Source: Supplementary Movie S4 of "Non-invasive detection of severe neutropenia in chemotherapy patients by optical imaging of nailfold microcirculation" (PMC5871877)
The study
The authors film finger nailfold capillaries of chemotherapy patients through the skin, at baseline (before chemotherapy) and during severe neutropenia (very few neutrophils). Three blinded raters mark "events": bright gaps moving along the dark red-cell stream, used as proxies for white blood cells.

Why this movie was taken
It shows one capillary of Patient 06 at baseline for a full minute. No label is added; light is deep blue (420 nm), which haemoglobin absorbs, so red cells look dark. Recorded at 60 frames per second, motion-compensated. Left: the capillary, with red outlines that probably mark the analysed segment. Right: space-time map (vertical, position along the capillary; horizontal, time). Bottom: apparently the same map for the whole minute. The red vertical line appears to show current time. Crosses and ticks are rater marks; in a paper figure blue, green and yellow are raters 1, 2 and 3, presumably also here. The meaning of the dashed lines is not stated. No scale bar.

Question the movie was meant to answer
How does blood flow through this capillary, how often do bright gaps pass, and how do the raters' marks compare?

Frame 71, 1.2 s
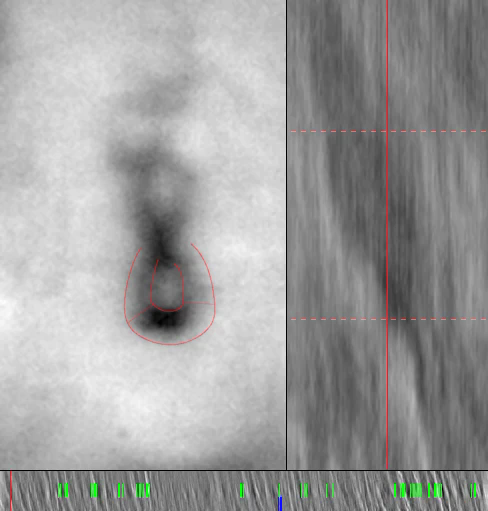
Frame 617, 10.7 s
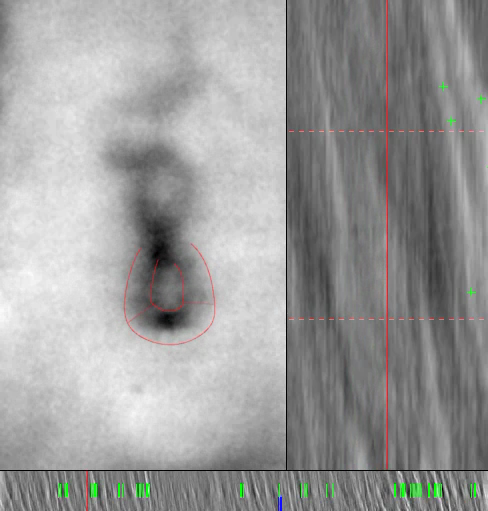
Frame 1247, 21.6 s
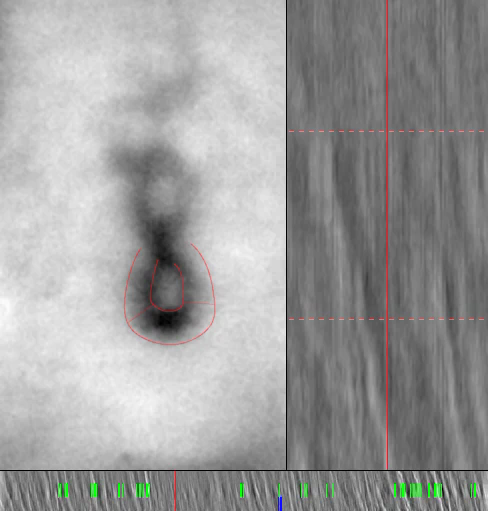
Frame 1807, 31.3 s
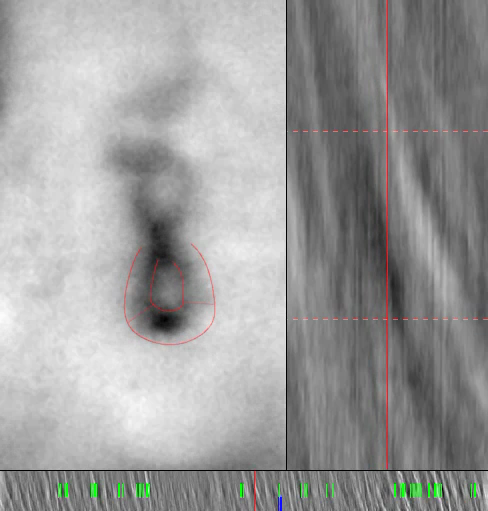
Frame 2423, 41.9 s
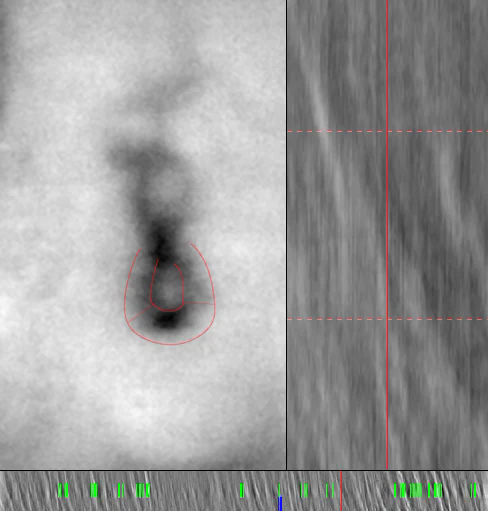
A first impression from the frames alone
Bright gaps lose contrast abruptly at a similar place, about two thirds of the way around the apex. Seen: the bright gap near 8 s dims sharply roughly two thirds of the way from the upper to the lower dashed line. The very bright, broad gap near 18 s collapses at a similar place into a thin faint trace, and the unmarked gap near 36 s also fades around there. The gaps near 49 and 53 s stay visible further. Inference: if plasma separated at random, gaps should fade at scattered positions, so a preferred place suggests a local process. Red cells may slip past a white cell or refill the gap on the bend, or the lumen may widen or dip there so that red cells in the light path hide the gap. The thin trace left near 18 s could be the compact remnant of a longer plasma pocket, possibly the cell itself. If so, persistence past this point might separate cells from plasma better than peak brightness.

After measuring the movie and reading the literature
Bright gaps and dark bands fade together
In one fingertip capillary, bright gaps fade as they leave the tip of the loop, but dark bands of red cells fade at the same place, so the fading place is not special to gaps and probably reflects how well each stretch of vessel shows in the picture.

The test named as refuting the claim was run, and it came out against it: dark red-cell bands lose contrast where bright gaps do. A second test came out against my own first explanation: vessel darkness alone is too weak to account for the drop.

Bright gaps in this capillary round the tip and then become hard to see. The first reader chose three that seemed to fade two thirds of the way through the loop and proposed that red cells slip past or refill them.

All three fade, but two of three do so near the stated place: by rows 272 and 260 in a loop spanning rows 128-316. The third lasts to row 304. Neither sharp edge coincides with a frame jump, and nothing clipped.

Counting every track changes the picture. Seven of 38 gaps fade in rows 260-300, against 16 of 38 at the loop end, rows 300-340. Twenty-two of 37 dark bands fade there too. Medians are 318 and 320, p = 0.51. Contrast of both kinds is low before the tip, peaks at it, falls to about half beyond it, and partly recovers by row 400. Refilled gaps would not be expected to be equally faint beforehand or to recover.

What makes the tip so visible is open. Absorbance is highest there (1.27, against 0.52 before and 0.81 after) and tracks signal strength (Spearman 0.53-0.78 along the vessel). Yet it predicts contrast of 0.85 at row 340 where 0.46 and 0.51 are measured. Focus, depth and averaging across an outline wider than the lumen remain untested, and real smoothing by flow is not excluded.

A small difference remains: at row 280 gaps keep 0.86 and dark bands 0.98 of their contrast (p = 0.03-0.04, one of seven rows, not significant after correction). In Movie S2 one gap turns from a full-width break into an edge notch at the bend, which could produce this. No white cell is identified. The thin trace near 18 s follows a six-frame ridge jump and cannot be called the cell.

Movie S3, the same capillary as S2, repeats a drop in the loop for gaps (37 to 20) and dark bands (14 to 8): one independent repeat. Movie S1 is too coarse.

The source paper plots one such dimming event (Fig. 5e) and proposes persistence as a feature. This capillary had about one majority event (Fig. 6), so most gaps counted here are not agreed events. The conclusion covers two capillaries and is a caution: before using fading to judge a gap, compare it with dark bands at the same position.

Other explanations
1. Gap stops filling the lumen on the bend (about 35% as a contributor to the early loss at 8 and 18 s). For: in S2 one gap spans the first limb, then is an edge notch in the bend (n = 1 event); at 18 s a spot shifts from outer to inner edge; small bright-dark gap at row 280. Against: that difference does not survive correction; dark bands fade too.
2. Real smoothing of both gaps and bands by flow (about 20%). For: would hit both, and absorbance under-predicts the drop. Against: contrast is equally low upstream and recovers by row 400.
3. Red cells overtake a white cell and the thin trace is the cell (about 7%). For: thin trace. Against: no white-cell contrast; 6-frame ridge jump.
4. Ridge switching between overlapping gaps (about 30% as contributor): best ridge jumps at rows 240-280 for gaps near 474, 943 and 1052.
5. The 'two thirds' point is chance alignment of three chosen examples (about 50%): 7 of 38 gaps fade in rows 260-300, and the third example is outside it.
6. Map normalisation or dropped frames alone (under 5%): same hump in my own map, no jump at the 8 and 18 s edges.

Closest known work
Nearest: PMC5871877 (source, opened). Same data; Fig. 5e shows one event dimming in the loop. Left as new here: a count of half-fade positions for bright gaps and dark bands, which shows a shared site; this is a caution, not a biological discovery.
PMC7763965 (opened, passages): automated gap counting in nailfold space-time maps; passages read do not describe position-dependent fading.
PMC10587353 (opened, passages): oblique back-illumination in oral mucosa separates leukocytes from the plasma gap in front of them; no fading on a bend.
PMC2740820 (opened, passages): white cells marginate just downstream of sudden widenings in microchannels, strongest at 25 to 50 um; in vitro and wider than this capillary.
Searches found nothing closer in the open literature.

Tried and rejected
Rejected for the 8 and 18 s gaps: saturation and frame jumps. Seeding bias rejected.
Came out against my first reading: absorbance alone predicts only a 15% fall by row 340, not the ~50% measured, and the fractional-absorbance model predicts a rise. I narrowed the explanation accordingly.
Also against: extreme bright values fall from row 210 (99.7th percentile 98.6 to 70.9 at row 270) while the darkest 1% still deepens (-46 to -53); the 12 brightest gaps retain 0.38-1.40 at row 280, versus dark bands p = 0.052.
Weak tests: dividing by row SD scatters the fade rows, but SD contains the gaps. Tracker sanity check: in S3, 12 of 28 bright gaps halve at rows 224-236, so clustering can be detected.
Could not be run: focus or depth along the vessel, white-cell identity, other patients' maps.

